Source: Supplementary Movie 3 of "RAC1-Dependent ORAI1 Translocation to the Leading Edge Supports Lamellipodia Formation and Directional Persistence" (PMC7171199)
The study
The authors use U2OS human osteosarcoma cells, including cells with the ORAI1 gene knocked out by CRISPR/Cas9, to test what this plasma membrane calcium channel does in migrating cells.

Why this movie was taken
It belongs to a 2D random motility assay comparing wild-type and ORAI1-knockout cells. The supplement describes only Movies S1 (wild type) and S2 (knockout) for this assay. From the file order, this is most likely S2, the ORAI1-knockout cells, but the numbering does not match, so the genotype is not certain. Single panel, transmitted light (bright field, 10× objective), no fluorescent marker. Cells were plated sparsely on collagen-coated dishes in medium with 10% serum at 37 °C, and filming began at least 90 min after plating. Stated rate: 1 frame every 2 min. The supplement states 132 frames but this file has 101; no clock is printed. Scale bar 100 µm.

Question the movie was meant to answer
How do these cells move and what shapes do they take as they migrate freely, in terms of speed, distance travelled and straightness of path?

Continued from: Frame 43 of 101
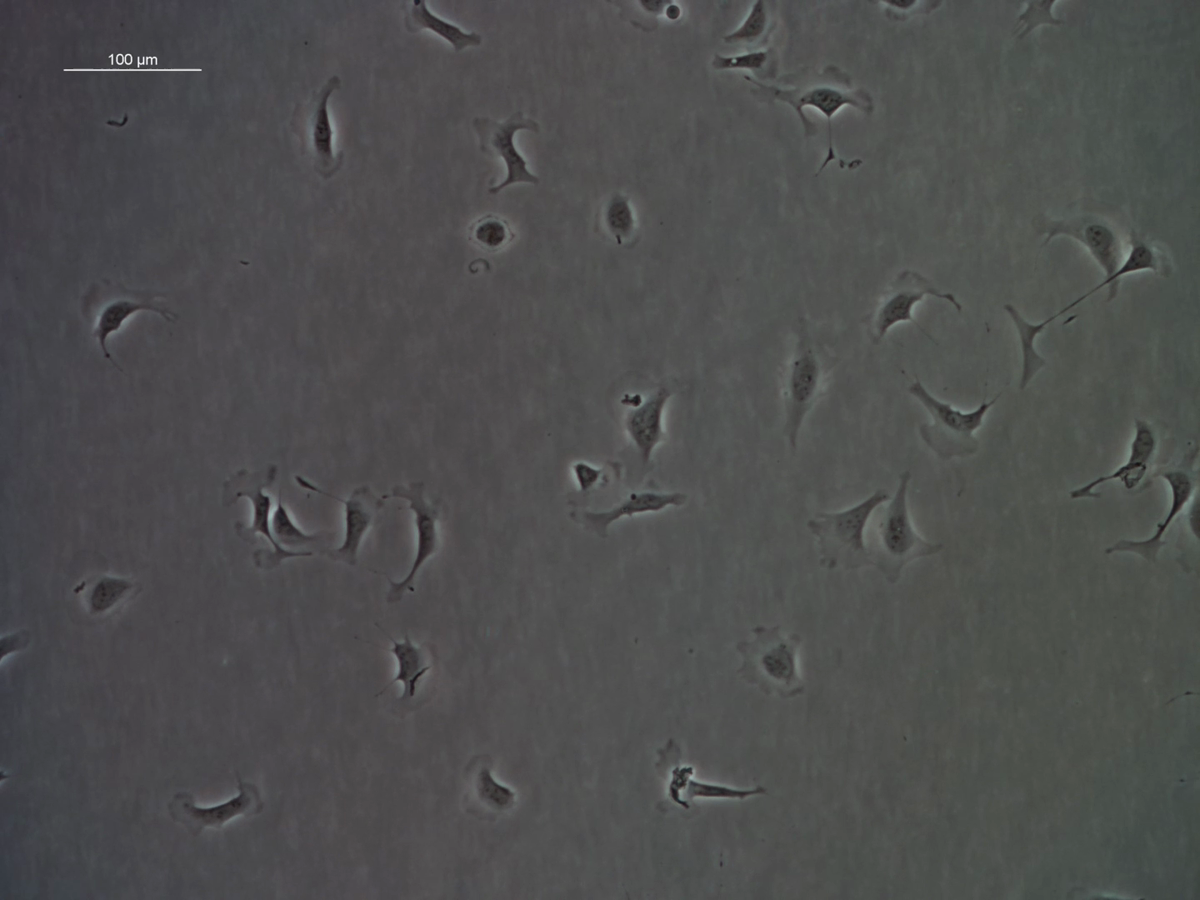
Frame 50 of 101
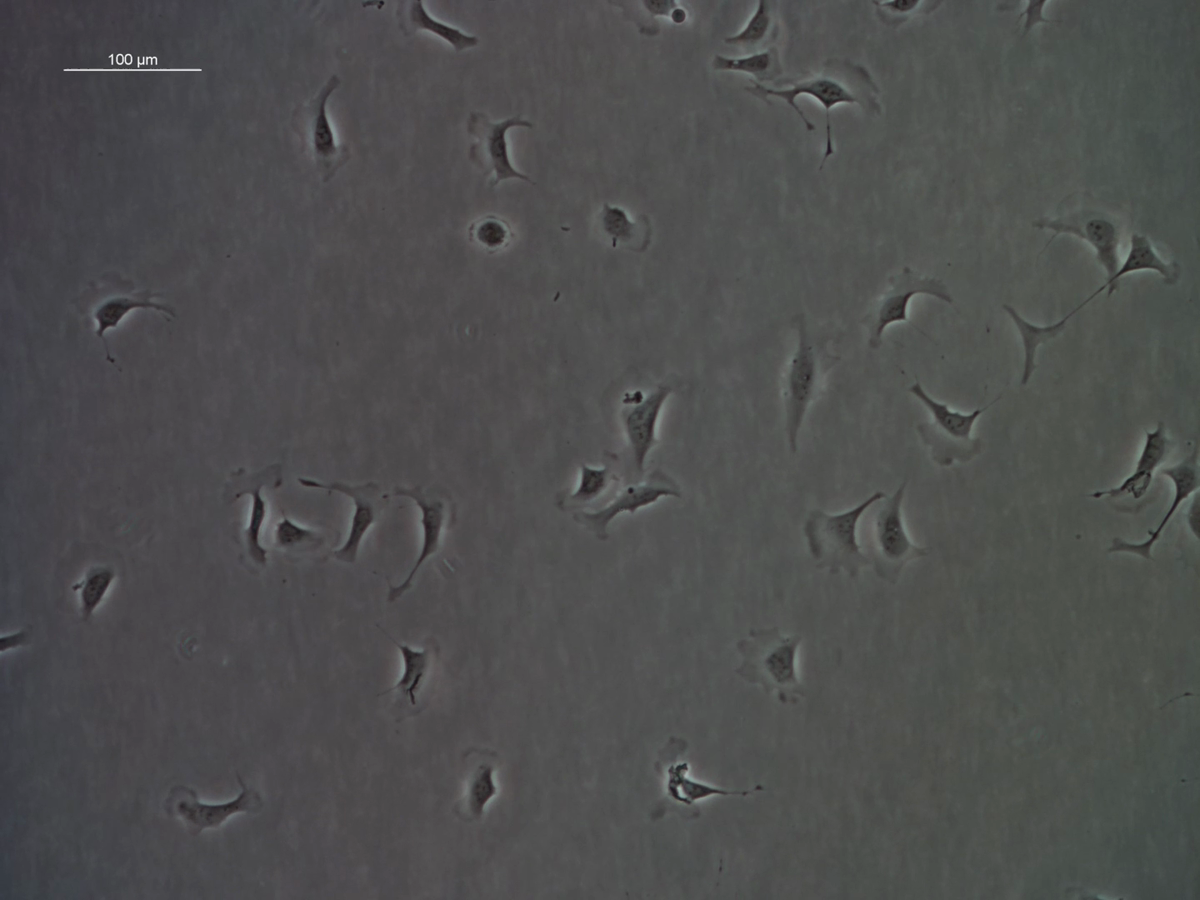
Several cells now resolve competing or all-round protrusion into one front by building a concave rear, mostly without travelling far. The upper-centre crescent was waisted between two lamellae and is now a single crescent with one lamella opposite a smooth arc. The lower-right spread cell begins to break symmetry, flattening on one side while its lamella persists opposite. The left cell of the right-of-centre pair draws its edge inward facing its neighbour, opening a gap. Local myosin II tension probably suppresses protrusion along these edges; in the pair, contact inhibition could contribute.

Recently contracted cells rebuild lamellae. The oval upper-centre cell extends a thin one, further evidence against mitotic rounding, and the compact cell beside the central crescent re-spreads. The bottom-centre cell keeps turning, its body moving about 10 µm behind a lamella now at its upper side. The reversing cell's stalk shortens as its forked foot collapses, but its tip holds, as does the upper-right tether.

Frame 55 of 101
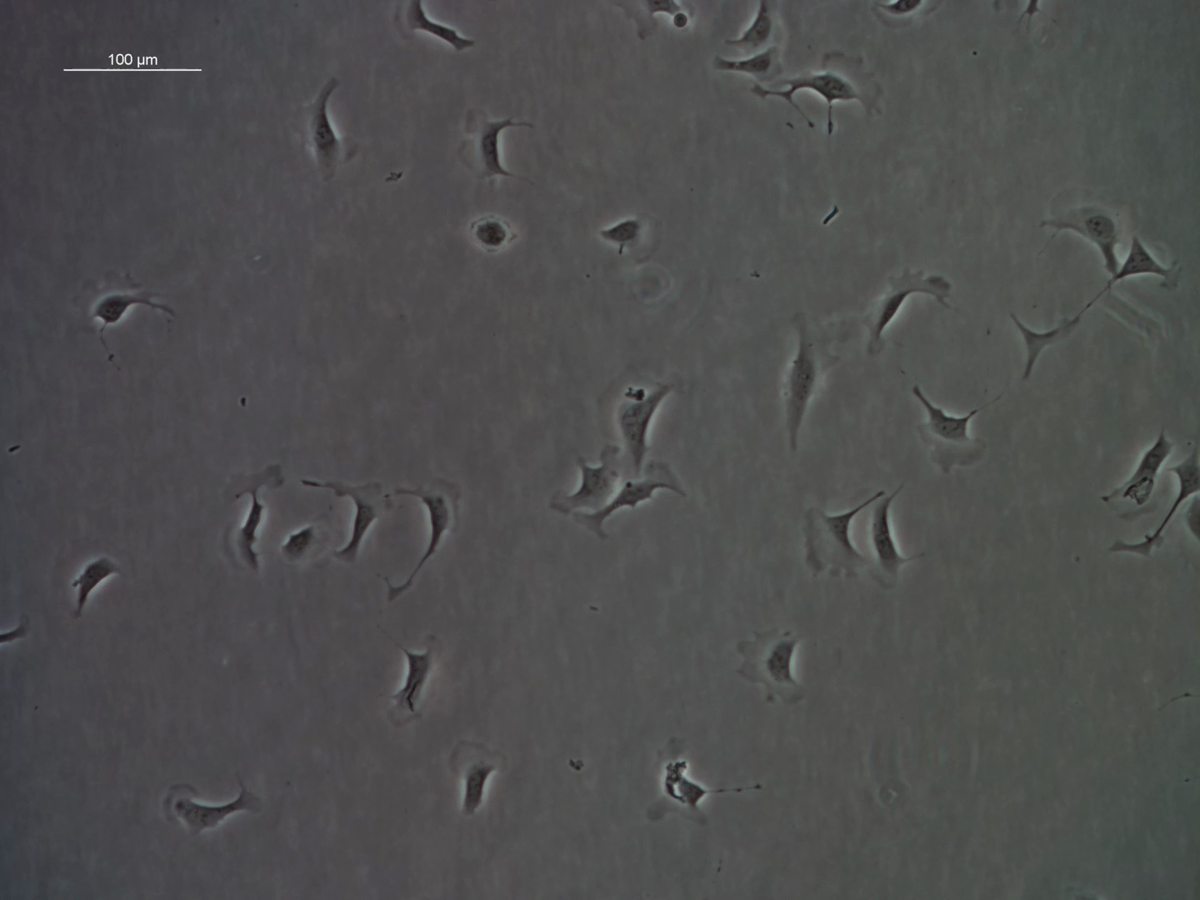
Re-spreading and further polarisation dominate these ten minutes, with several bodies moving 6 to 10 µm. The compact cell beside the central crescent recovers steadily from its abrupt tail loss, pushing several broad lamellar points outward. Its new adhesions probably let protrusion win over contraction again, but it has not yet chosen a front and stays in place.

Others sharpen a rear. The isolated left cell, previously spread around its nucleus, becomes a small crescent with a tapered tail and moves about 8 µm away from it. The bottom-centre cell now carries a clear fan above a narrowed body. The right cell of the right-of-centre pair forms a concave edge facing away from its neighbour, so contact inhibition alone does not explain the pair's shapes.

Contraction persists elsewhere: the oval upper-centre cell narrows to a tapered body behind its thin lamella, and the small left-cluster cell compacts as it moves about 10 µm into the space between its neighbours. Near the top, the reversing cell's downward stalk shortens by roughly 20 µm, gradually, unlike the earlier abrupt tail losses. The upper-right tether still holds.

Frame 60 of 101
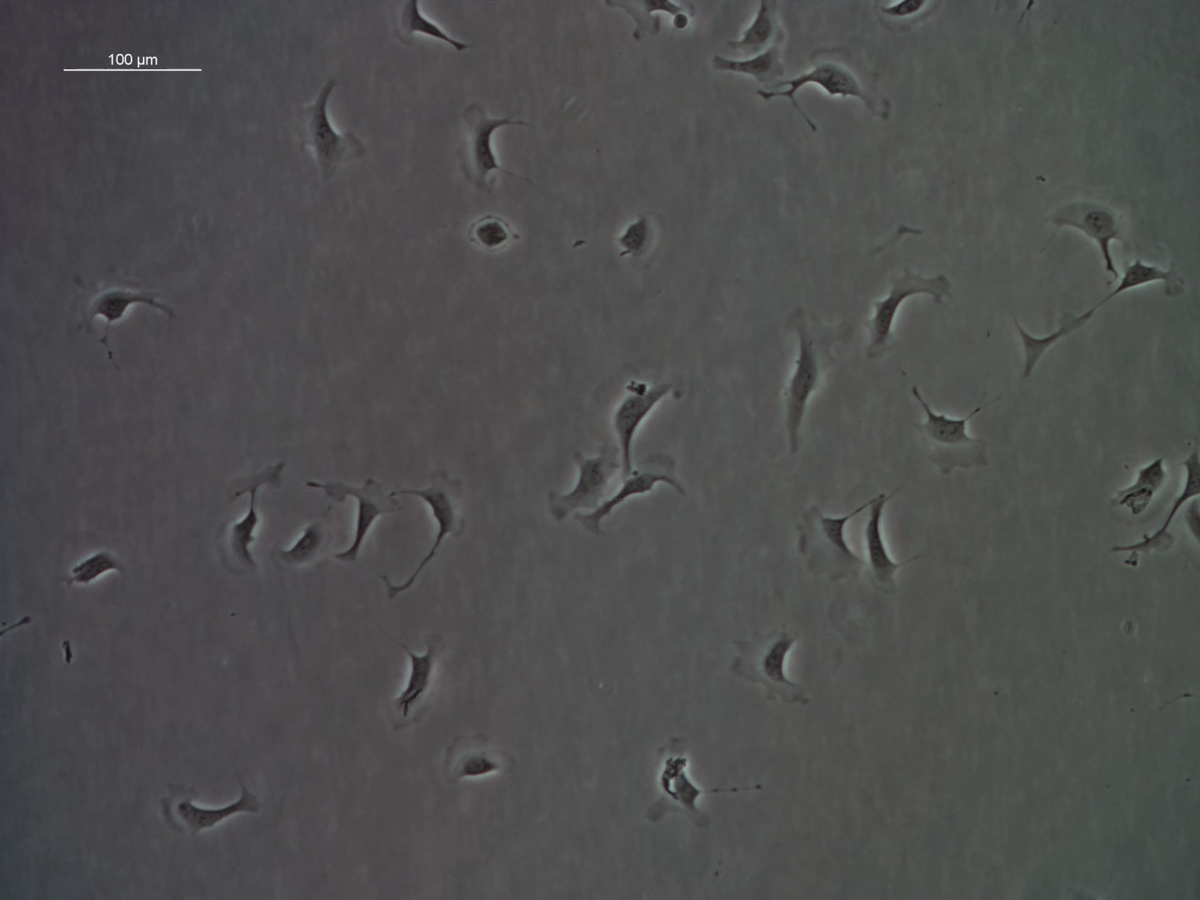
Rear retraction now carries some bodies forward. The bottom-centre cell gives the clearest case: its narrowed rear collapses about 25 µm, mostly between frames 56 and 59, and the body moves roughly 10 to 15 µm toward the fan built earlier, ending as a crosswise oval. Probably its rear adhesions yielded to myosin II tension with a lamella already in place, unlike the earlier tail loss beside the central crescent. The isolated left crescent also draws in its tail, but swings crosswise as it moves about 7 µm.

The reversing cell near the top finally frees its downward stalk, gone by about frame 58 to 60, although its left-hand arm and strand still hold and its body gains only a few micrometres. The oval upper-centre cell turns and shifts about 10 µm into its lamella.

Protrusion resumes elsewhere: the small left-cluster cell re-spreads, and the upper-left cell pushes a lamella from one side, possibly a new front. At the upper right, the tethered cell's triangular body flattens, while thin lamella extends from the anchored foot along the neck toward it, so the old rear is now protruding.

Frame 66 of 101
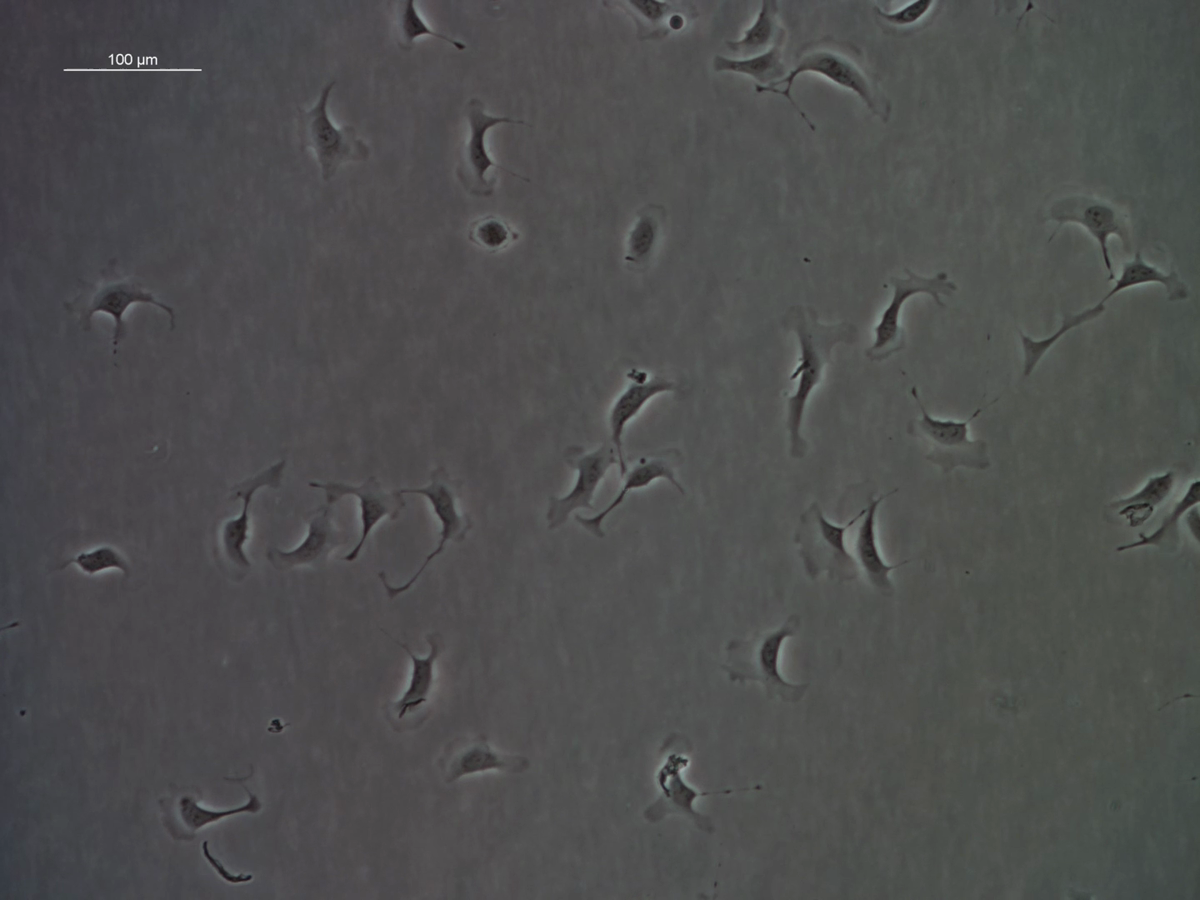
Recently contracted cells now recover by re-spreading, while some polarised cells keep travelling. The oval upper-centre cell lengthens and grows a lamella along one side, its body gaining about 7 µm. The bottom-centre cell, compact after its rear collapse, spreads lamella sideways, and the small left-cluster cell flattens until it nearly meets its neighbour. Adhesion and protrusion have probably regained ground once rear tension was spent, so retraction and spreading alternate in these cells. The central crescent turns away from its lower neighbours, its body moving about 9 µm as its tail stretches between them.

The reversing cell near the top loses its pointed outline by about frame 63 and becomes a smooth crescent with one broad lamella. Its left-hand strands still hold, so complete rear release was not needed to consolidate the new front. The upper-centre crescent instead regains lamella at both ends, showing its single front was temporary. The compact cell beside the central crescent elongates and narrows at its waist, still without one front. At the upper right, lamella keeps spreading from the narrowing foot along the neck, so the thin stretch next to the body shortens: the old rear is advancing toward the cell body.

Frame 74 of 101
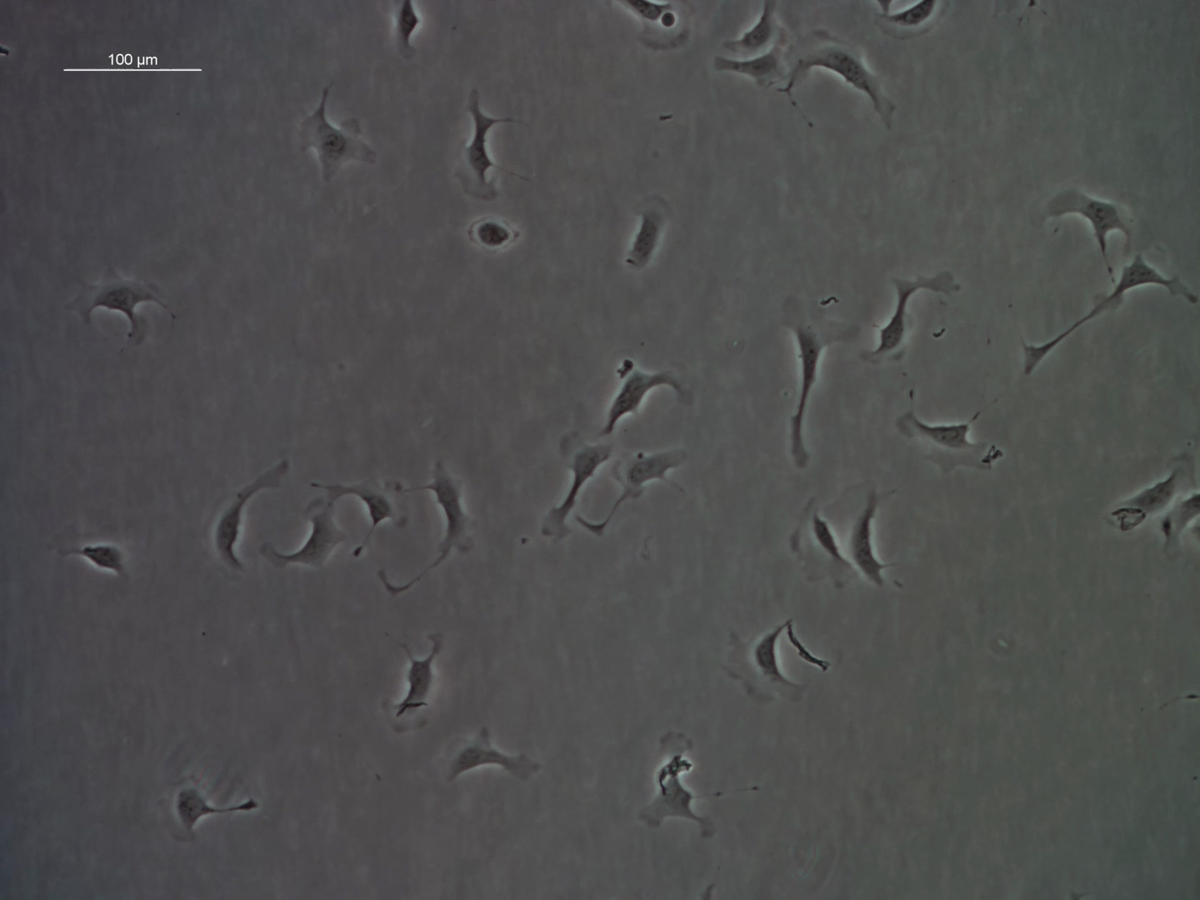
Several cells now release or rebuild rear attachments. The central crescent thins its tail to a thread by about frame 71 and loses the last contact near its lower neighbours only between frames 73 and 74. Its body advances about 6 µm, mostly while still tethered, so the thinning tail probably offered little resistance to traction from the front.

In the right-of-centre pair, the left cell abruptly drops its arm reaching its neighbour between frames 69 and 70. The remaining edge straightens, probably under myosin II tension, while its lamella persists on the far side. The far-left cell loses the beaded strand at the end of its downward tail, but the arm itself broadens into lamella, so a former rear anchor becomes a protrusion. The round-bodied centre-right cell, now a spindle, moves its body about 10 µm toward its lower end, away from its old direction of travel.

Polarity stays variable. The long cell above the pair shifts its body toward its broad upper lamella, drawing the rest into a narrow tail with its foot still attached. The bottom-centre cell rebuilds a concave rear, but the waisted cell beside the central crescent keeps lamella at both ends. At the upper right, the thin part of the neck fills with lamella and joins the body broadly by about frame 74, although the foot itself narrows.

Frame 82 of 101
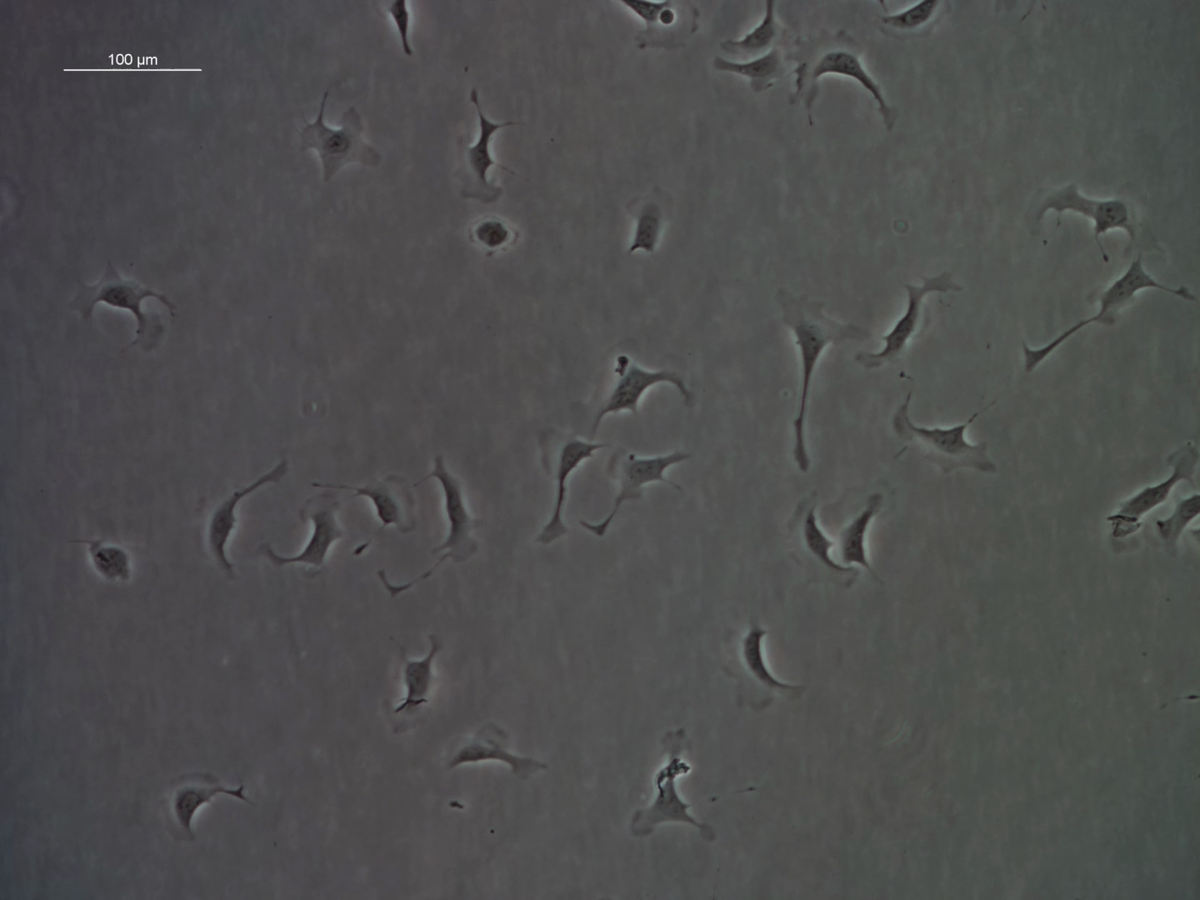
Competing attachments are now being resolved, but not always by clean release. The waisted cell beside the central crescent finally polarises: lamella spreads at its upper end while the waist thins to a strand and the lower lamella shrinks to a foot, so one former front becomes a tail and the body moves about 12 µm away from it. The long cell above the pair likewise carries its body about 10 µm toward its upper lamella. In the left cluster, the cell with a downward tail moves about 6 µm while the tail tip stays stuck, joined to the body by a hair-thin strand. Its tip adhesions hold, so the tail stretches instead of releasing.

At the upper right, the tethered cell's body shifts about 10 µm back along its neck toward the anchored foot, with lamella spreading where body and neck meet, so it is reversing. Its neighbour's tail shortens as that cell spreads crosswise.

The lower-right crescent steadily advances nearly 10 µm with a smooth rear. In the right-of-centre pair, the right cell contracts and the two cells meet at one end. The isolated small left cell rounds up late, for reasons still unclear.

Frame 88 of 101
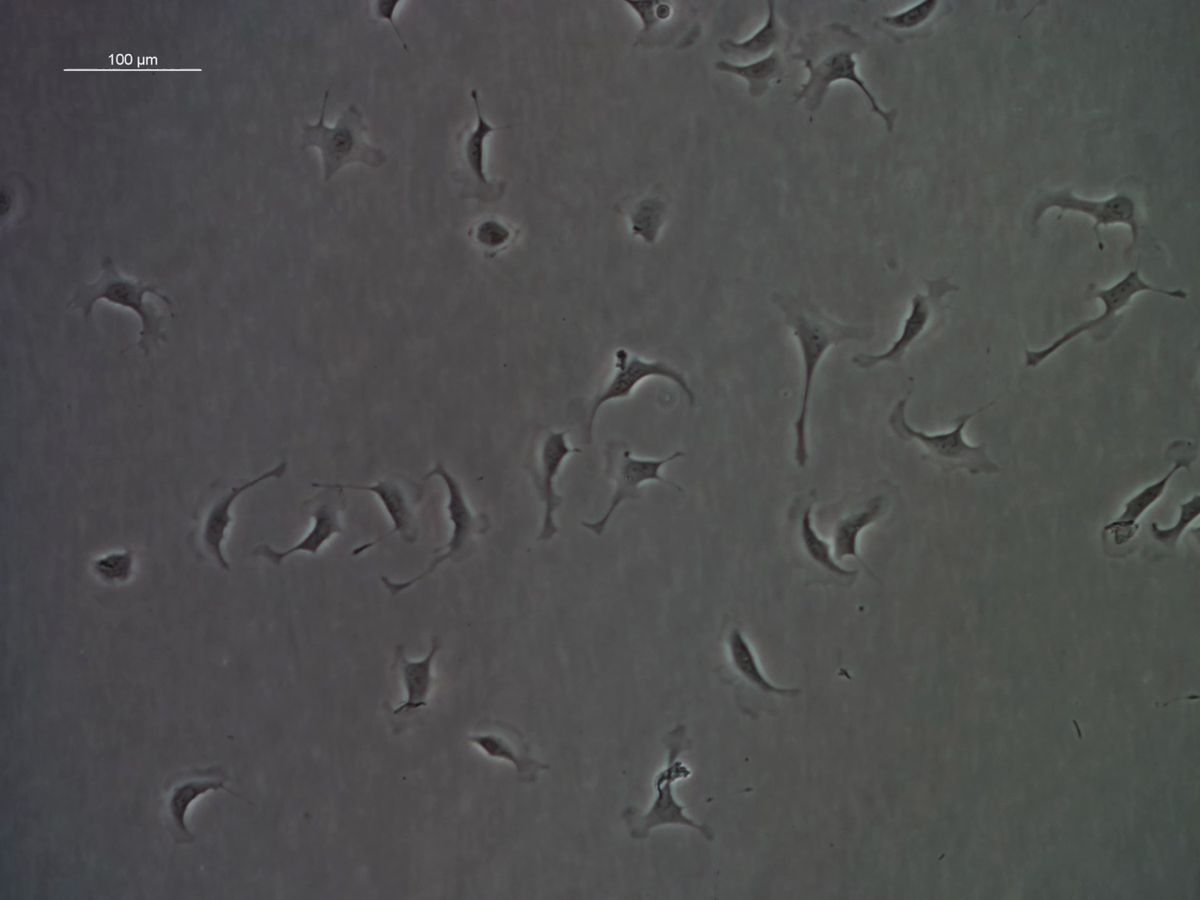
Anchor release now turns several cells, because losing one end of an arc leaves traction pulling against whatever still holds. The lower-right crescent shows this best: its upper horn comes free around frames 84 to 85 and that end swings 10 to 15 µm toward the lamella, while the opposite tip stays stuck. The smooth crescent becomes a spindle, so its steady advance was temporary. The bottom-centre cell draws in one arm and thickens, and here the release does carry the body, about 12 µm toward its remaining lamella, a new direction. The lower-left cell at the edge of the field, now a crescent, loses its foot late, leaving a fine strand, probably a retraction fibre.

The upper-centre crescent pulls in its side points, becoming smoother with its lamella below and a narrow tail above. The large crescent near the top re-spreads on one side and narrows its other horn into a tail.

The upper-right tether still holds while the body moves a further 8 µm or so toward it, continuing the reversal. The small rounded cells stay compact without dividing, so their rounding remains unexplained.

